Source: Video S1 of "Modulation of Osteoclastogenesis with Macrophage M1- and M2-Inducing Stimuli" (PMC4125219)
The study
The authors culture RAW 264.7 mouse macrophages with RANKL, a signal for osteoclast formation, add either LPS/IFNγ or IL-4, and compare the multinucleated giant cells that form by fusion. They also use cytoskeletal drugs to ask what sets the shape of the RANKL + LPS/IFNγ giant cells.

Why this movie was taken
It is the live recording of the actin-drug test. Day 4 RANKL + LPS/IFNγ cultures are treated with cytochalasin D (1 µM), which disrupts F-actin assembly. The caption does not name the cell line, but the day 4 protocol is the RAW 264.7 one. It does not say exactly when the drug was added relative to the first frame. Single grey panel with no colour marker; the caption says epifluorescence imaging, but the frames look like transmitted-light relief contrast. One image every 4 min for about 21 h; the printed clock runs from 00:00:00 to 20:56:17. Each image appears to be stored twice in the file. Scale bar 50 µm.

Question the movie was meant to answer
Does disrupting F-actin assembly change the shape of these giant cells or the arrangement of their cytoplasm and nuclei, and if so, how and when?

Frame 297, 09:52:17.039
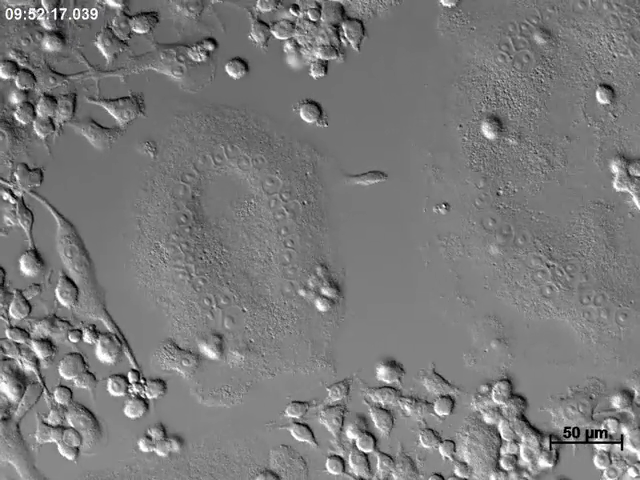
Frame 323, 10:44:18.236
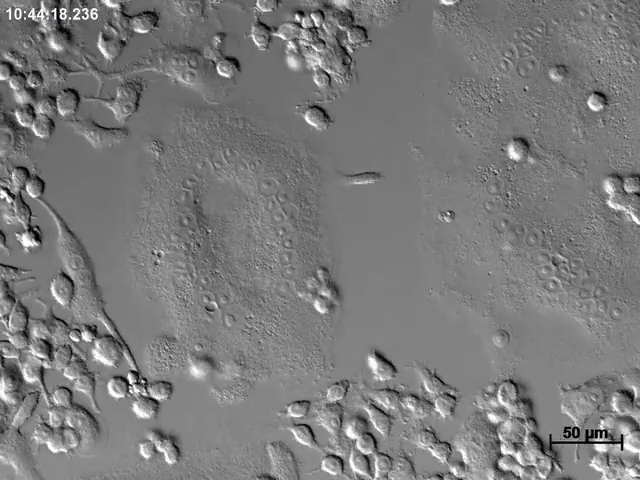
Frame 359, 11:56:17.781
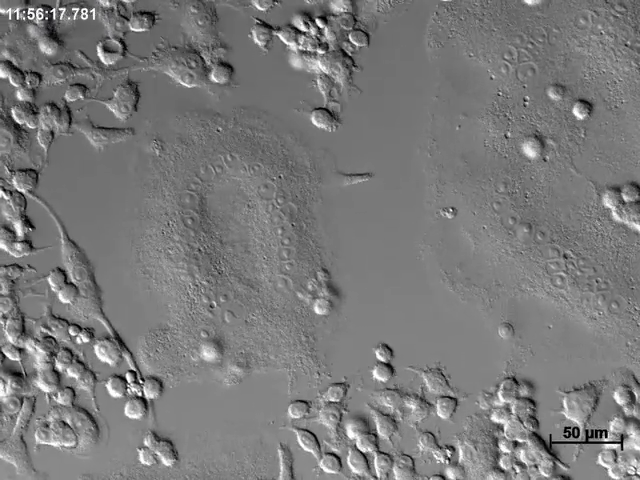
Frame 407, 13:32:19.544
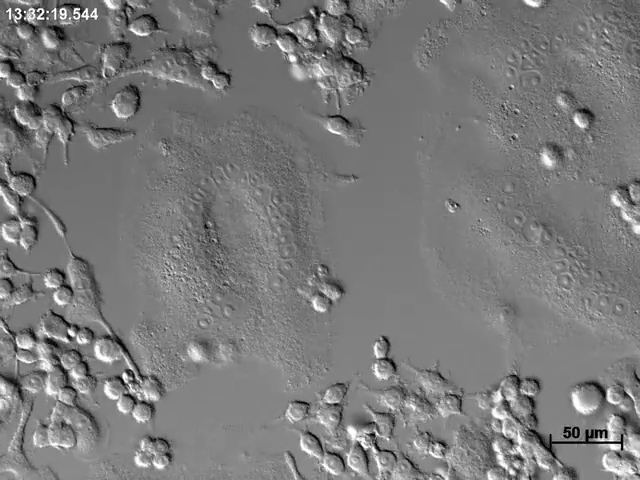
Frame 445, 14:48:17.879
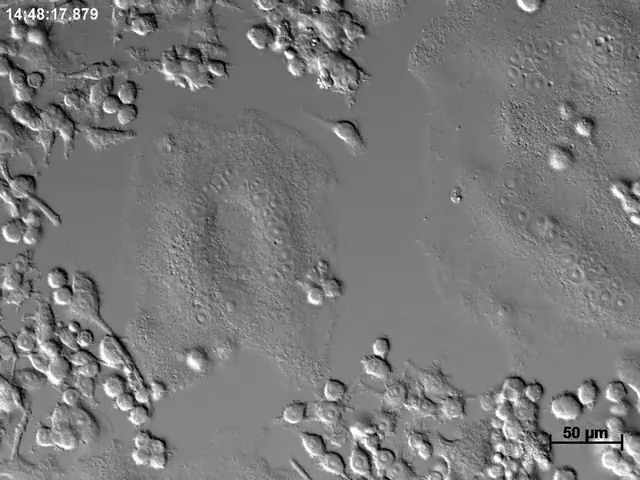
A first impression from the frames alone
After probable fusion, the nucleus moves in within tens of minutes but the donor granules stay as a separate patch for hours. Frames: the macrophage nucleus moves through its sheet to the giant cell, and a nucleus emerges inside by about 10:36. The anucleate coarse-granule patch it left stays recognisable in the same lobe until about 15:32, although its border fades by about 11:56. Inference: membranes merged and the nucleus was pulled in quickly, while cytoplasm mixed very slowly. This suggests active nuclear capture, perhaps by microtubules, with little cytoplasmic flow at the rim. Alternatively the patch is an adherent anucleate fragment and the cells never became one. A surface cell hides part of the nucleus's path.

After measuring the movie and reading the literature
A fused macrophage's nucleus leaves its granules behind
In one of two apparent mergers seen, a macrophage's nucleus slid about 17 µm into a giant cell within an hour, while the grainy cytoplasm it left stayed recognisable at the rim for roughly another hour or more before blending in; in the other, the grains dispersed first.

What could not be tested comes first. No marker reports membrane or content mixing, no microtubule-drug movie is available, and neither other movie gave a matched single-cell merger. Within this movie the full pattern, nucleus in first and granules lagging, holds in 1 of 2 events.

In event 1 a small flattened macrophage sits against the lower left lobe of a cytochalasin-treated giant cell. From about 9:36 its nucleus slides through its own sheet, passes beside a refractile surface cell, and emerges inside the host at 10:32. It covers about 17 µm in 56 min, then another 15 µm by 11:56, and settles near resident nuclei. A resident nucleus nearby barely moves, so stage drift is not the cause. The overlap with the surface cell lasts about 40 min, but a rim stays visible and no second nucleus comes out later.

The grainy sheet left behind is real, but shorter-lived than claimed. Its texture is about twice typical host values at 10:32-10:44 and still raised at 11:40, with a weak point at 11:08 when it matched the highest host disc. Its border weakens by about 11:10 and cannot be separated by about 12:00-12:20. The texture is in the host range at 12:04 and 13:04. The coarse cluster at 15:32 follows that dip, texture identity is lost within about 30 min, and the same lobe made coarser clusters before the merger. Persistence of about 1.1-1.5 h stands; persistence to 15:32 does not.

In event 2 a donor at the edge of the right giant cell flattens at about 9:00-9:16. Its granules disperse in about 45 min, while its nucleus moves about 11 µm in the first hour and about 28 µm by 11:56. Nuclear speeds are similar in the two events; granule mixing is what differs. Fast nuclear entry with slow mixing is therefore not a rule.

The best account of event 1 is fusion, inferred from the lost border and the nucleus's long stay. The force on the nucleus is untested. Microtubule pulling fits the source paper's report of inward nuclear drift and microtubule penetration under this drug and dynein pulling of newly fused nuclei in muscle, but local inward streaming remains possible, and so does an anucleate fragment that stayed closed for a time.

The source passages and Figs 7 and 8 do not mention this merger. Nuclear movement after fusion is known in muscle, so what is new is small: one event in a macrophage giant cell, with a partly contrary second. Two-colour nuclear, soluble and lysosomal reporters, with and without cytochalasin D or nocodazole, would decide it.

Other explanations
1. Adherent anucleate fragment or incomplete merger (about 15%). For: sharp upper border until about 10:50 and a persistent texture. Against: the border disappears and the texture becomes continuous with the host. No membrane marker, so not excluded.
2. Nuclear identity error (about 10%): the donor nucleus stayed under the refractile surface cell and a resident one emerged at 10:32. For: overlap at frames 305-315. Against: a rim stays visible, and no second nucleus came out when the surface cell moved.
3. Donor only crawled over or under the giant cell (about 5%). Against: the cell body spread and lost relief while the nucleus alone moved on.
4. For the late part only: the 14:24-15:32 cluster is native host vesicles, not donor granules (about 65%), given the dip to host level and native coarse clusters before the merger.
5. For the force only: passive inward streaming under cytochalasin D rather than nuclear capture (about 40-50%). A nearby resident nucleus moved about 5 px while the donor nucleus moved about 44 px, which argues against uniform flow but not local flow.

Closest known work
Nearest opened: PMC9917663, a review citing Cadot et al. 2012: the nucleus of a newly fused myoblast migrates toward resident nuclei, dependent on microtubules and dynein. Same: directed movement of a newly added nucleus after fusion. Differs: muscle; the passages read do not follow donor granules. Left as new: a macrophage giant cell under cytochalasin D, and the timing of the donor's grainy patch in one event. The Cadot paper itself was searched for, not found, and not opened.
PMC6221100 (opened): time-lapse of human osteoclast fusion by partner and contact type. Differs: passages read do not follow the nuclear path or granule mixing.
PMC7554939 (opened): review of osteoclast and macrophage multinucleation and actin linkages. Differs: passages read do not cover granule mixing after nuclear entry.
PMC2788420 (opened): muscle heterokaryons; centrosome proteins gather on foreign nuclei over 6-48 h. Differs: no early nuclear or granule dynamics.
PMC6412741 (abstract only): cytochalasin D reduces hybrid formation in breast cancer cells. Differs: other cells, no post-fusion dynamics.

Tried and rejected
Automatic nuclear fitting with a relief-disc template: rejected, stuck at the smallest radius with poor scores; positions are by eye.
Nuclear swelling after entry: the event 2 nucleus looks about 12-13 px, later about 16 px wide, but flattening and focus are alternatives; in event 1 the bright body may be a nucleolus. Not claimed.
Texture map of the whole lobe: display saturated, not used.
Tracking the patch to 15:32 by texture: failed.
Matched single-cell mergers in the blebbistatin and untreated movies: macrophages touch the untreated giant cell without clear entry. Two multinucleated cells seem to join late there (frames 172-211), the lower cell's nuclei still clustered in their own grainy cytoplasm at the end: a different kind of event, not a control.
My first draft called event 2 the reverse order and gave 8-11 µm of nuclear movement; rechecked, it is about 11 µm and the difference in nuclear speed is modest.

